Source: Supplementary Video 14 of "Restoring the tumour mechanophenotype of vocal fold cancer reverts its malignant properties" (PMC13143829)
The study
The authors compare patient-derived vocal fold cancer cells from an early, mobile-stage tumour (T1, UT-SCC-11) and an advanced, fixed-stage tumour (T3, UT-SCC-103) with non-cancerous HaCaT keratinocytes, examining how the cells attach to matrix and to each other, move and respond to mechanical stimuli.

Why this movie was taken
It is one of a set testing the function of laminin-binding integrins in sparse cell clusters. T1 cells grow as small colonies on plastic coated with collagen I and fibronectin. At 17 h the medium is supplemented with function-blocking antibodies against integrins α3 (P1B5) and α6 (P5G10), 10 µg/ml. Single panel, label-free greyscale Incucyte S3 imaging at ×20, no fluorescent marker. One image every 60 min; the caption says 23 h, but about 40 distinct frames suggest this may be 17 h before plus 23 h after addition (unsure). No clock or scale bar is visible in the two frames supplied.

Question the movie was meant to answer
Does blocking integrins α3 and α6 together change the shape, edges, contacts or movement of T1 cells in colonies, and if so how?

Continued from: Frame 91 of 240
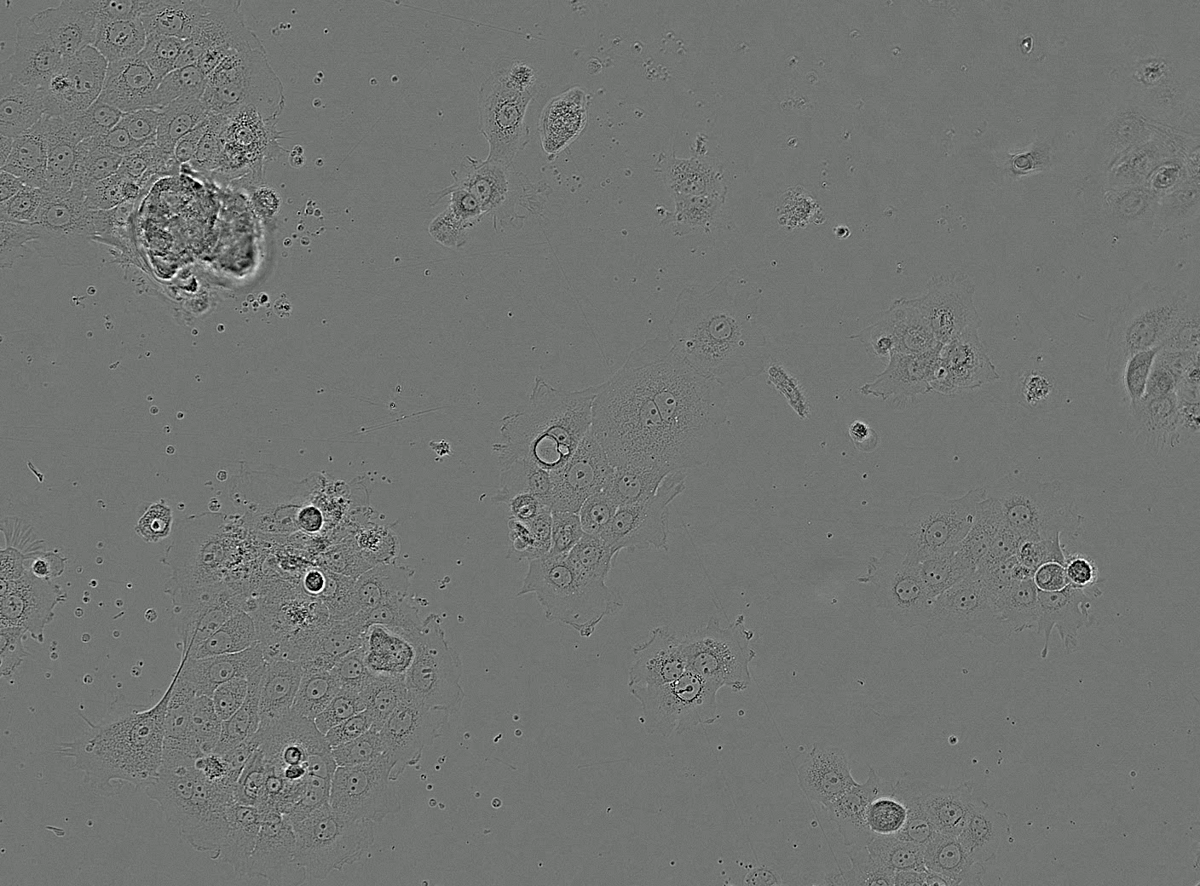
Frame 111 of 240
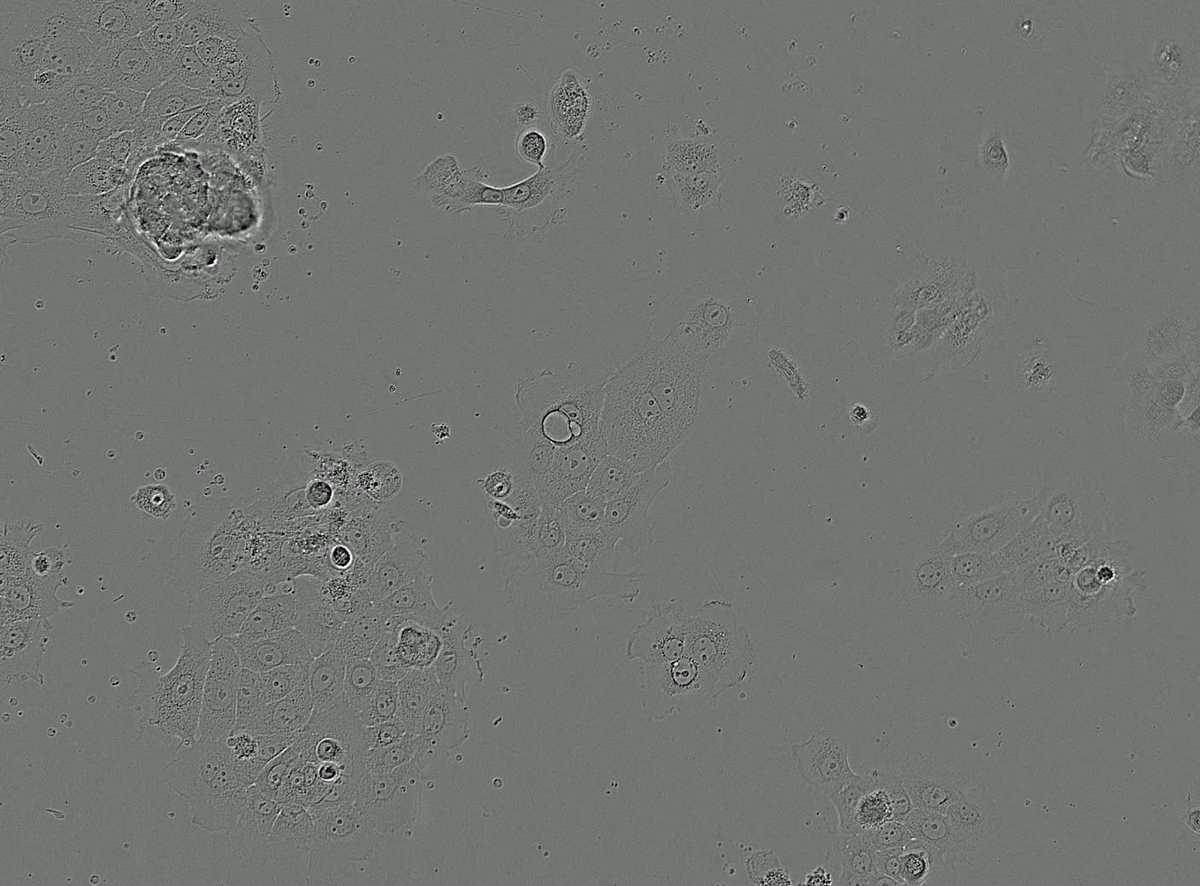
The T1 cells test their new chain contact, still about five hours before the antibody. Over two hours the cell above the isolated pair first lies flat against it, then rounds into a sphere that stays tethered to the pair by a thin stalk. The tether supports real adhesion in the chain, and mitotic rounding is the likeliest reason for the sphere. The pair beneath bows into a taut arch, probably under actomyosin tension.

Other cells contract and recover on the same scale. The cluster above the right-hand colony pulls part of itself into dense, angular bodies midway and is flatter again by the end. The large lower colony's edge cell loses its taut trailing margin. Spreading continues elsewhere: membrane fans out beneath the aggregate, and the three-cell cluster keeps broad lamellae.

In the lower-right group the cell that had stayed round turns granular and ragged, which favours death over mitosis, while another cell below it rounds. Polygonal sheets remain joined. Contraction, rounding and death of single cells are therefore part of the untreated culture.

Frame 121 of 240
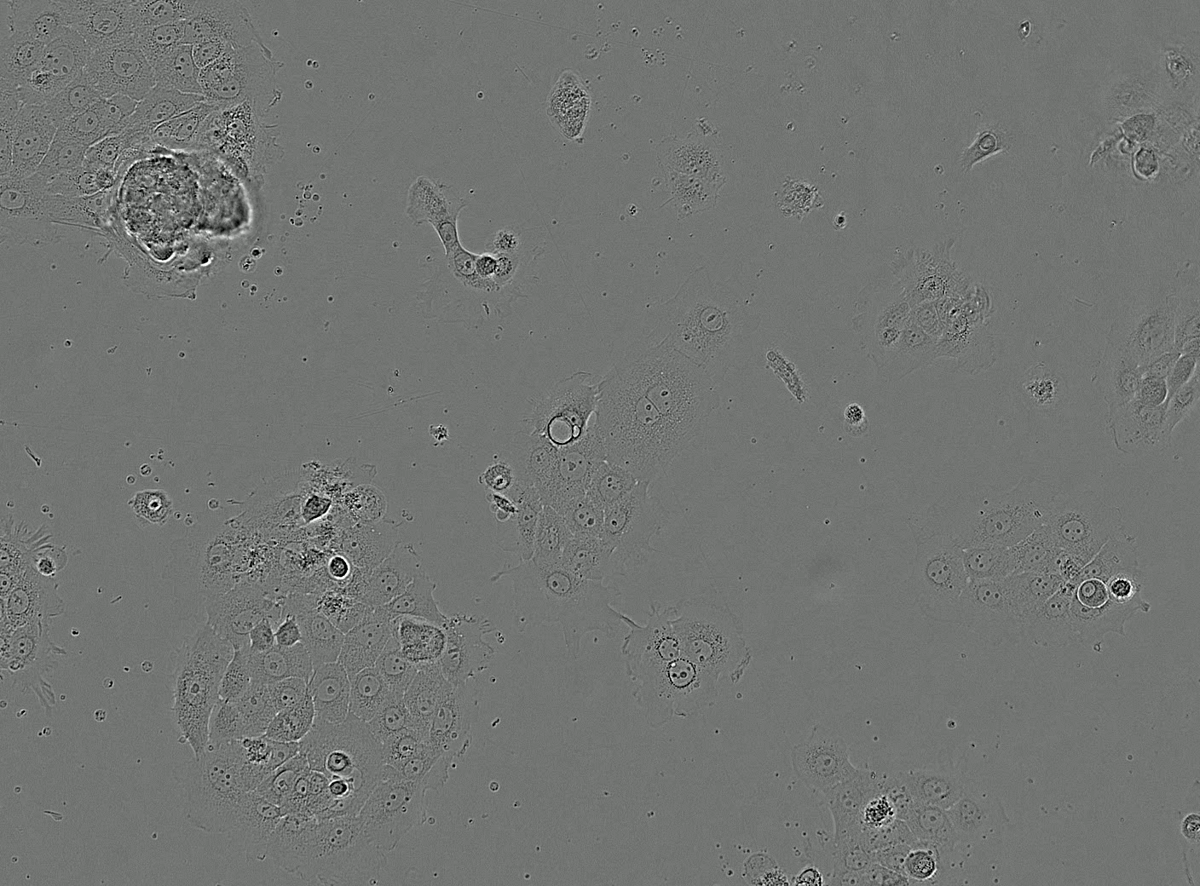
The untreated T1 cells let several colony margins retract at once, trading smooth lamella for spikes and pointed tails within about an hour. The upper colony's outer edge frays, the left-edge colony trails long fibres, and the central colony's lower cell draws out tapered points. Old adhesions are probably releasing unevenly under actomyosin pull. This happens some four hours before the antibody, so frayed margins are within these cells' normal range.

The tethered sphere travels with its partners as the chain swings downward, and two small round cells now sit against the pair. Mitosis followed by reeling-in through the tether is the likeliest reading, so the cell-cell adhesion bears load. Two small, dense, angular cells also appear side by side in the lower colony, perhaps new daughters.

Other cells regain grip: the cluster above the right-hand colony spreads a broad lamella again. One dark sphere in the lower colony's debris turns angular, so calling it dying was premature. The lower-right group's granular cell breaks into a fragmented clump, consistent with death. Sheets stay joined.

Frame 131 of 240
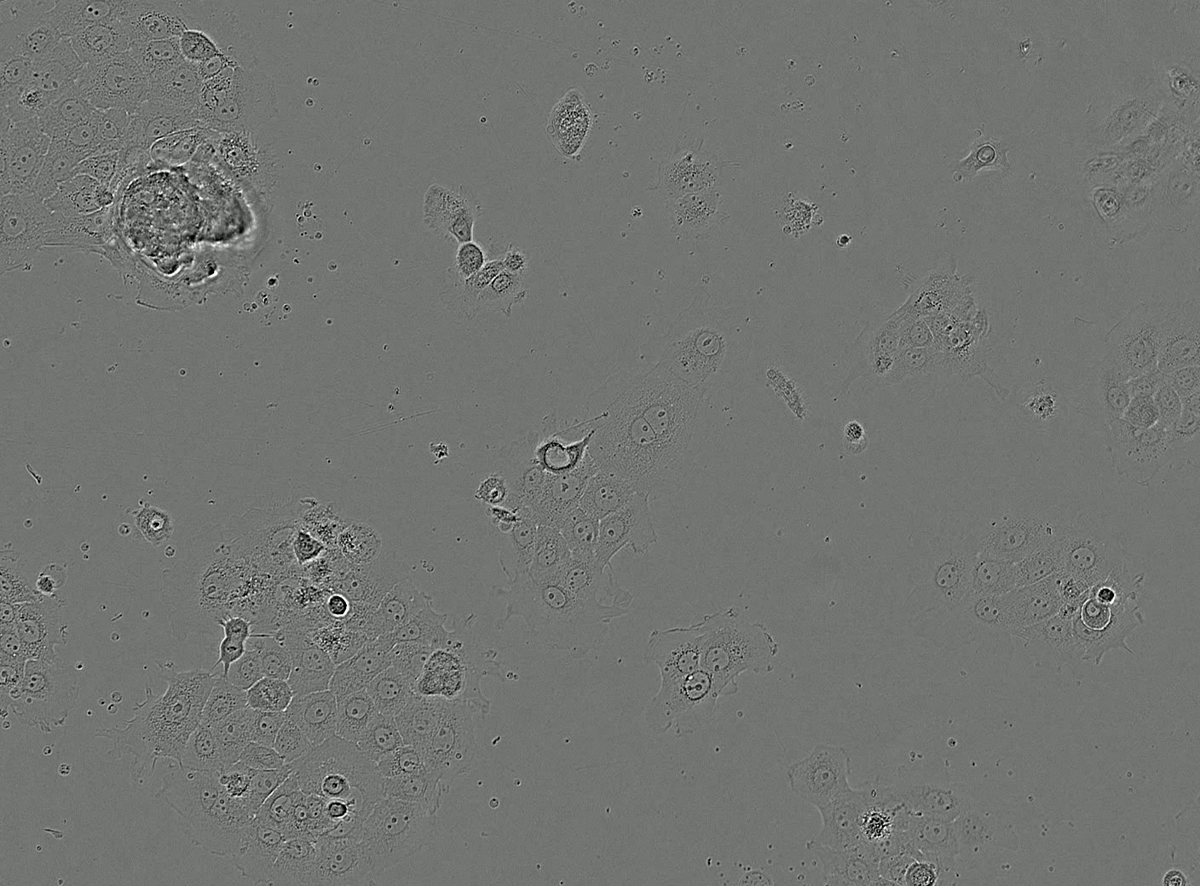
The T1 cells, still untreated, rebuild substrate contact after rounding while several free edges tighten, all within about an hour. In the chain beside the upper colony, the dense sphere is replaced by small, flatter cells that put out a spiky lamella, supporting the mitosis reading, though one small cell stays round. A neighbouring chain cell becomes compact and oval, yet remains joined on both sides. The rounded cells in the upper-right group also give way to flat ones.

Elsewhere contraction wins: the cluster above the right-hand colony gives up lamella and leaves long fibres, the central colony's cell with the large vacuole-like space collapses into a dense, tapered form, and the lower colony's edge cell shows spikes along its outer side. Actomyosin pull on ordinary, turning-over adhesions is enough to explain this.

The left-edge colony loses its long trailing fibres, so that fraying was not sustained. Polygonal sheets persist. The cells thus show strong but local and uncoordinated contraction while α3 and α6 integrins are still free to bind laminin.

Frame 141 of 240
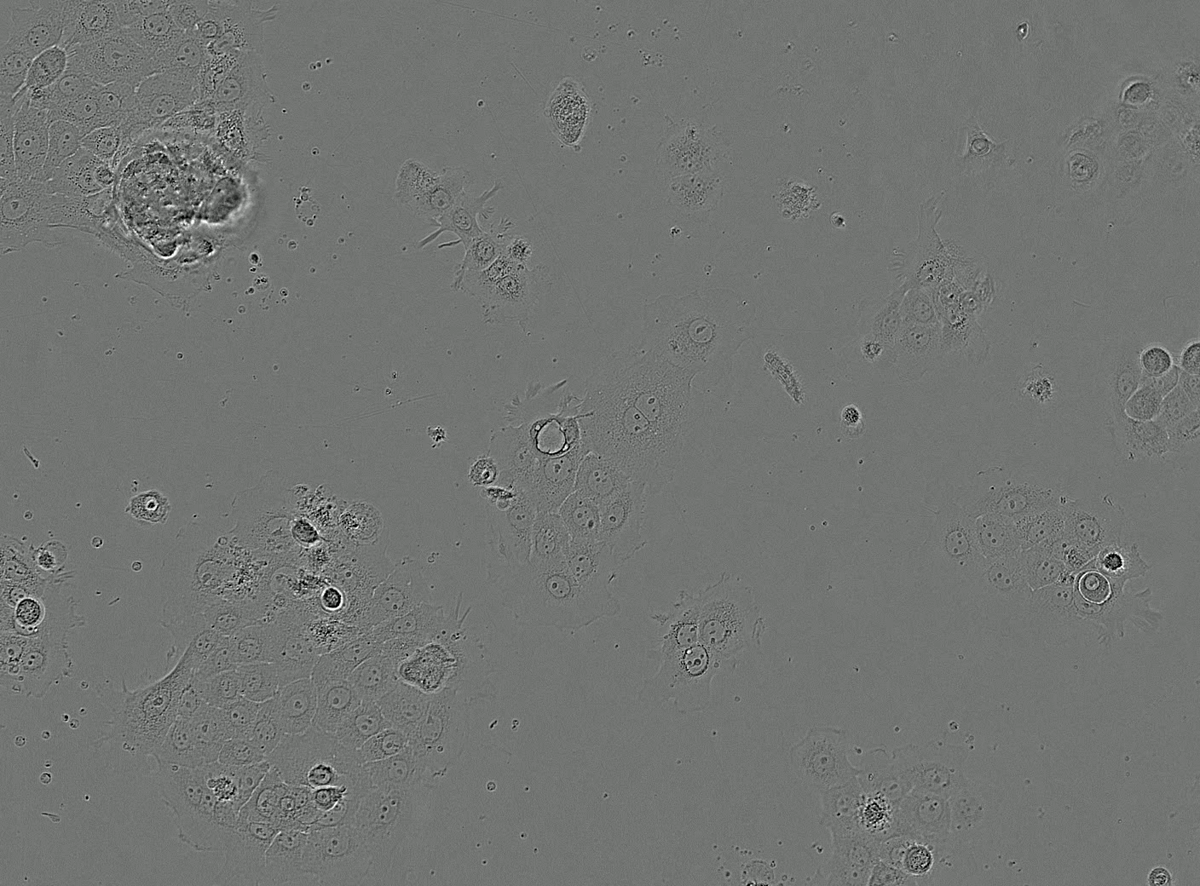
The T1 cells, about two hours short of the antibody, re-spread from several contracted states, but many of the new edges are split into fingers rather than smooth lamellae. In the chain beside the upper colony, the compact oval cell flattens between its partners and puts out narrow, separated arms and fan-like tips. The central colony's collapsed cell reopens around its large vacuole-like space with a fronded margin, so that collapse was reversible. Similar fingers line the upper colony's outer edge and the outer end of the right-hand colony.

Probably actin drives protrusion faster than adhesions fill in behind it, or parts of the edge retract and leave the fingers standing; the images do not separate these. Fingered edges can therefore arise with the laminin-binding integrins unblocked.

Rounded, sharply outlined cells appear in the far-right and left-edge colonies; mitosis or local loosening could explain them. The lower colony's dense angular cell is no longer distinct, and polygonal contacts hold.

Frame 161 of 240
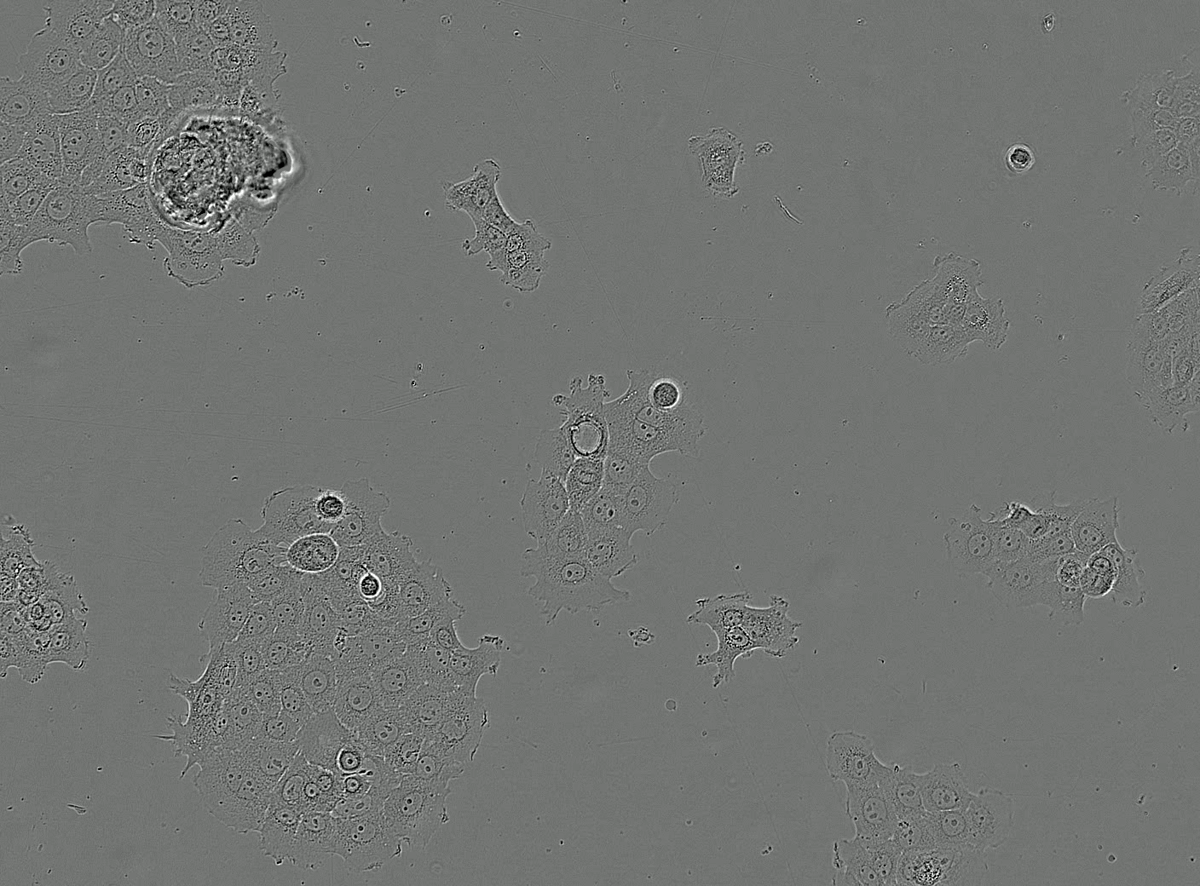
The T1 cells meet the antibody here: this image is the seventeenth of the hourly series, matching the stated 17 h. The field shifts, most loose debris disappears and weakly held cells are lost, including the spindle beside the central colony and isolated round or granular cells. Cells are displaced far more than in any other step, so the response is fast or more than an hour has passed.

The remaining colonies now share an edge state. Thin, faint lamellae give way to sharply bounded, scalloped margins, with concave arcs strung between pointed corners, clearest in the chain, the three-cell cluster and the central colony. Arcs like these form in other cells where line tension pulls free edge between separate adhesions (PMC8391736). Probably α3/α6-dependent grip on laminin weakens and collagen- and fibronectin-binding integrins hold the corners.

The central colony draws in its large binucleate cell, and a dense sphere now sits on it. Sharper focus exaggerates the outlines but cannot make the arcs. Cell-cell borders survive; T1 cells given anti-E-cadherin at the same point scatter instead, so fresh medium alone is an unlikely cause.

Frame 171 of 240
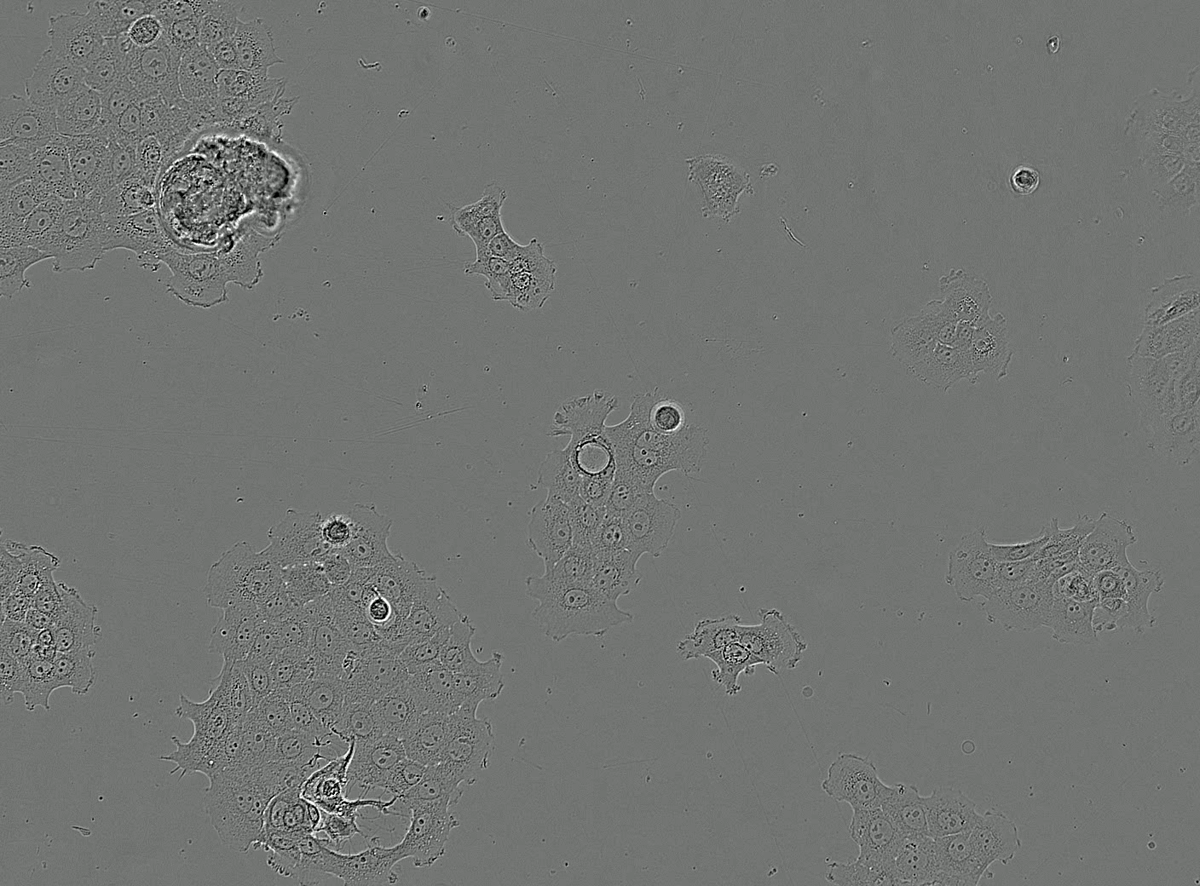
The large lower T1 colony loses continuity at one spot. Within about an hour a very large, pale, flat cell near its lower margin, which carried a few rounded cells, pulls into dense, angular bodies with taut arms. A cell-free gap opens, crossed by fine strands that are probably retraction fibres and bounded by the smooth concave rim of its neighbours. Collapse or death of that one cell explains this better than failure of the sheet; weakened α3/α6 anchorage could favour it, but nothing here reports the cause.

Elsewhere the cells re-spread: the large oval cell near the top of this colony gives way to small flat cells, probably daughters, and the right-hand colony's rounded pair and the left-edge colony flatten. Coating-binding integrins could support this.

The chain and three-cell cluster keep their concave arcs and pointed corners, so that edge state outlasts the medium change. Cells within the sheets also shift only about half as far in this hour as they typically did before the antibody. Polygonal borders persist away from the gap.

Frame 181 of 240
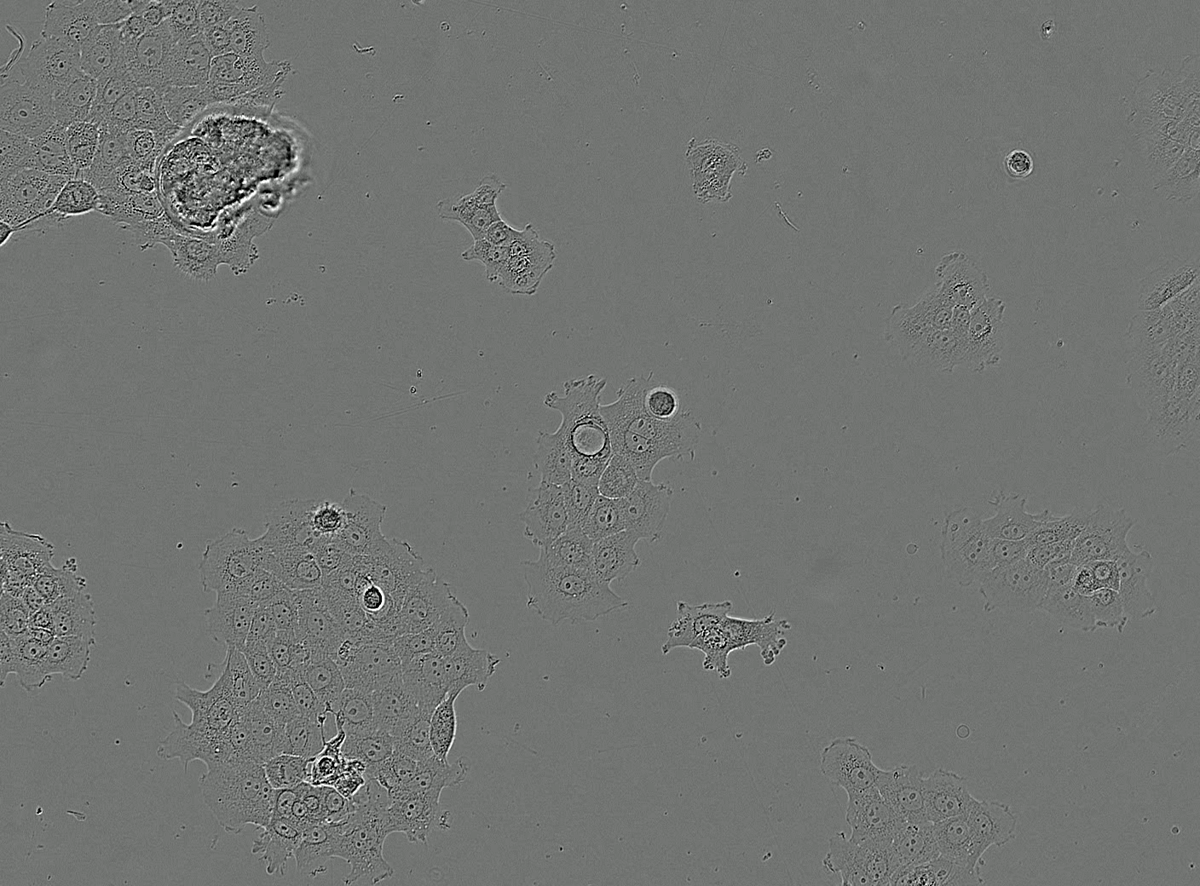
The large lower T1 colony closes its gap within about an hour. Flat, small polygonal cells now occupy the space, while the taut, dense bodies beside it shrink into a compact, granular clump. A collapsed or dying cell is thus cleared from the sheet and neighbours spread into its place, so enough substrate grip and cell-cell adhesion remain to restore continuity.

Contraction instead appears at other margins. In the upper colony, flat border cells give way to a dense, teardrop-shaped cell joined by a thin, straight tether to another dense cell, leaving a concave edge. The tether is probably under actomyosin tension. The three-cell cluster also pulls into a thick, narrow body with short arms, and a spindle appears at the lower colony's flank. Weakened α3/α6 grip on laminin could favour this, but baseline cells made spindles too.

The central colony and lower-right group stay spread, probably through coating-binding integrins, so any blockade response remains uneven.

